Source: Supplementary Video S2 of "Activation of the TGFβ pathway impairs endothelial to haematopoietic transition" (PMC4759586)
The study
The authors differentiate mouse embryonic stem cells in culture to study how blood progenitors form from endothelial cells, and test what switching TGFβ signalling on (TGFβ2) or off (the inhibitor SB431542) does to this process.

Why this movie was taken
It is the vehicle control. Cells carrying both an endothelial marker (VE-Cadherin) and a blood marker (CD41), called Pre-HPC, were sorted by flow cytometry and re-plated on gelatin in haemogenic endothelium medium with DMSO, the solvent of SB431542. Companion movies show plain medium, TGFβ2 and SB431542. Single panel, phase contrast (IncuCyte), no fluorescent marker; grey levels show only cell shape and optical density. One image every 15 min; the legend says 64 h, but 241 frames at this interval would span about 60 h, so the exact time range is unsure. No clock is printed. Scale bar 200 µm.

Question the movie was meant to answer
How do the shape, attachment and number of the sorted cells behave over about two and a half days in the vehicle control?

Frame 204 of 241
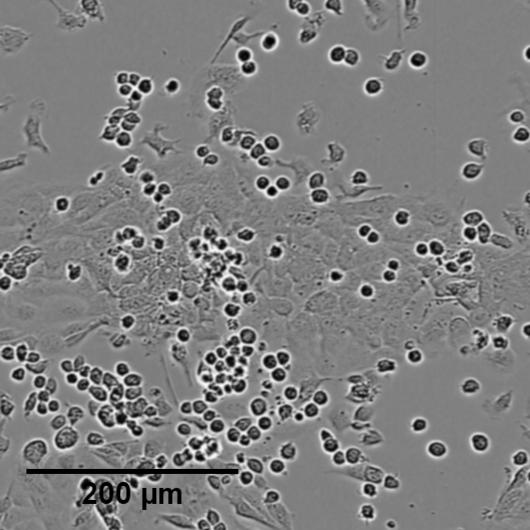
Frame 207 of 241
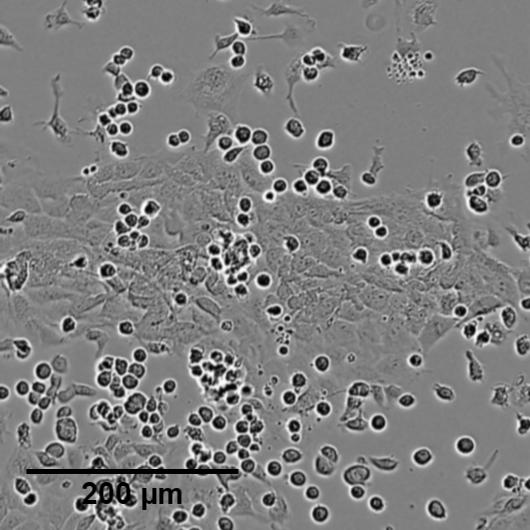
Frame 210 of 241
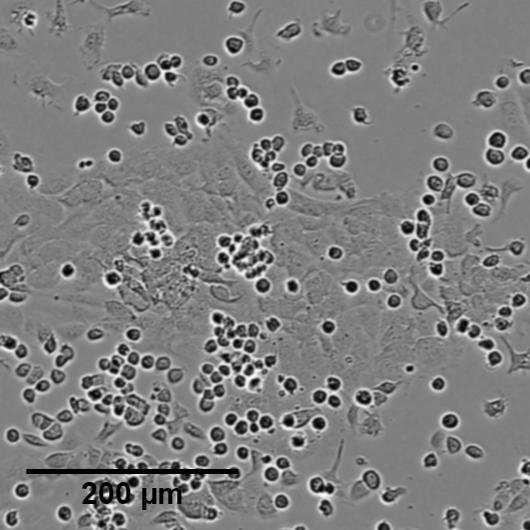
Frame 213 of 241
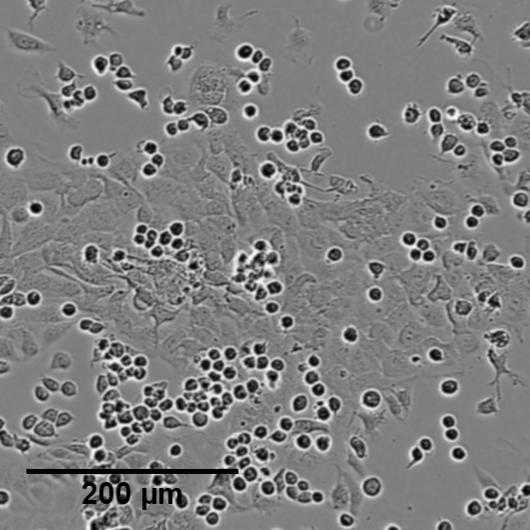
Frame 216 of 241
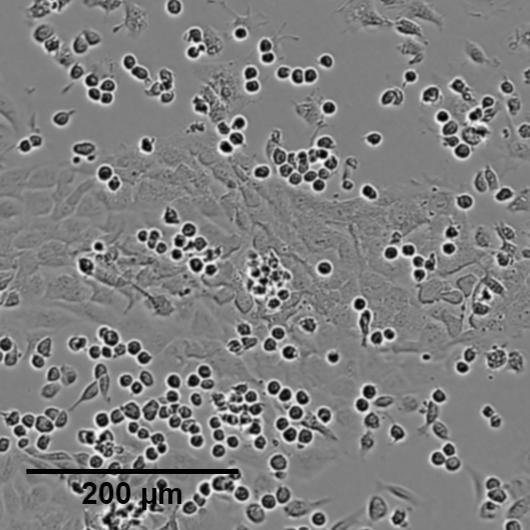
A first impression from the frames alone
One pile of compact cells stays together for about 9 h and travels about 125 µm while neighbouring clusters dissolve. In the contact sheets the pile moves steadily toward the right-hand sheet. It stretches and recompacts but remains one aggregate of about a dozen or more refractile cells. Clusters below the former seam and at the upper margin form and break within 15-60 min over the same period, so weak motile contacts do not explain this pile. Inference: its cells may be held by something the other clusters lack, such as a motile central phagocyte or stromal cell (like an erythroblastic island), a clonal cluster with real cell-cell adhesion, or a moving patch of adherent cells beneath it. An organised niche-like unit in a sorted Pre-HPC culture would be notable. Specks do not move with it, according to the earlier notes.

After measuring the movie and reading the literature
A clump of new blood cells shifts sideways
In a culture turning vessel-lining cells into blood cells, one clump of about a dozen or more compact cells stayed recognisable for nine hours while its centre shifted about 130 micrometres, but it gained and shed cells, nearby clumps also lasted for hours, and whether the same cells stayed together could not be tested.

What could not be tested comes first: at one image per 15 min individual cells cannot be followed inside the pile, so whether it keeps its members, is clonal, or contains any particular cell type is unknown.

The movie shows sorted endothelial-to-blood intermediates forming a flat layer and many round cells. From about frame 200 one compact pile sits on the layer beside the old granular mound. It is recognisable to the end and draws a continuous diagonal in a kymograph. Two trackers put its net shift between frames 204 and 241 at 129 and 133 µm to the right, about 14 µm/h. Drift or repeated frames do not explain this. The first reader's distance and duration hold for this one pile.

The contrast with neighbours does not hold. Both nearby aggregates that I followed, an upper-margin one and a looser left one, recur over nearly the same period. The pile is only 0.5 µm tighter than other crowded cells, and a nearest-peak tracker lost it at frame 236. It is not closed: cells stream on and off, and its fastest stretch, frames 222-231, coincides with a lobe joining on the right and area rising from about 2,790 to 4,160 µm². Part of the shift is therefore accretion.

With the pile masked, surrounding layer texture moved 12-17 µm right in the usable windows; the method recovered a synthetic shift. The window behind gave 46 µm with poor correlation, and the layer directly below is hidden. Carriage may contribute but probably does not account for 130 µm. No central nurse cell was seen when the pile loosened.

Among five other movies, one, S1 in plain medium, has a similar cluster, lasting about 10 h and shifting about 65 µm in another direction. S5 piles stay with a mound and are a weaker match; S4 is too crowded; sampled S3 and S6 frames show debris-like clumps, no matching pile, but were not tracked. A local-count metric failed to separate the movies.

The best reading, inferred, is a loosely cohesive, open cluster of new blood cells creeping over the layer; a crowding focus with full turnover is the main rival. The paper shows such groups in stills but only counts round cells. Haematopoietic clusters are well known in the aorta and in Sox17-driven cultures; what remains is the shift of two clusters, one per movie. Dense nuclear labelling with mosaic colours at 2-3 min would settle membership.

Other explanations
1) Moving focus of crowding with large member turnover, gaining on the right and losing on the left: about 28%. For: visible exchange, merging in the fastest block, ordinary spacing. Against: compact form kept in quiet stretches such as 212-223, and the S1 cluster lasted in sparse surroundings. Needs single-cell tracking; could not be run.
2) Carriage by a moving adherent patch: about 10%. For: left cluster and granular texture also shift right in one analysis, layer behind 46 µm (weak). Against: 12-17 µm in the other windows. The layer under the pile is hidden.
3) Central phagocyte or stromal cell, erythroblastic-island-like: about 5%. No large central cell seen when the pile loosened (frames 226, 227, 231, 233-236); a thin cell beneath cannot be excluded. No F4/80 or Ter119.
4) Drift, splice or focus artefact: about 2%.
Clonality: untestable here and compatible with 1 or the main reading.

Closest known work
Nearest opened: PMC10408172 (passages read): Sox17-transduced CD45low c-Kit high AGM cells form clusters on OP9 stroma; Rasip1 knockdown reduces cluster size. Same: haematopoietic clusters on an adherent layer in vitro. Differs: forced Sox17, OP9; no displacement in the passages read.
PMC3338791 (passages read): intra-aortic clusters, defined as more than three c-Kit+ cells, attach to the arterial floor and pass from endothelial to haematopoietic phenotype. Same: clusters on haemogenic endothelium. Differs: fixed embryos, no motion.
PMC5469869 (abstract only): proliferation and cluster architecture in the aorta.
PMC5220011 (abstract only): erythroblastic islands, the niche rival.
Left as new: only that one unmodified ES-derived cluster, and one in S1, shift over hours. Searches covered titles and abstracts, so absence from print is weakly tested.

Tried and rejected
Whole-frame registration: no consistent drift, several late fits failed. Texture-centroid tracking of the mound: rightward in one analysis, unstable and disagreeing between bands in others. Nearest-peak persistence test: lost the pile at 236, cannot prove uniqueness. Compactness: 0.5 µm difference only. First layer flow rounded to whole pixels and failed in some windows, replaced by pile-masked sub-pixel flow. Maximum local core count across six movies: does not discriminate, counts debris. Overlay picture in a check crashed after the numbers printed. S1 cluster before about frame 178 not linked because two groups meet there.

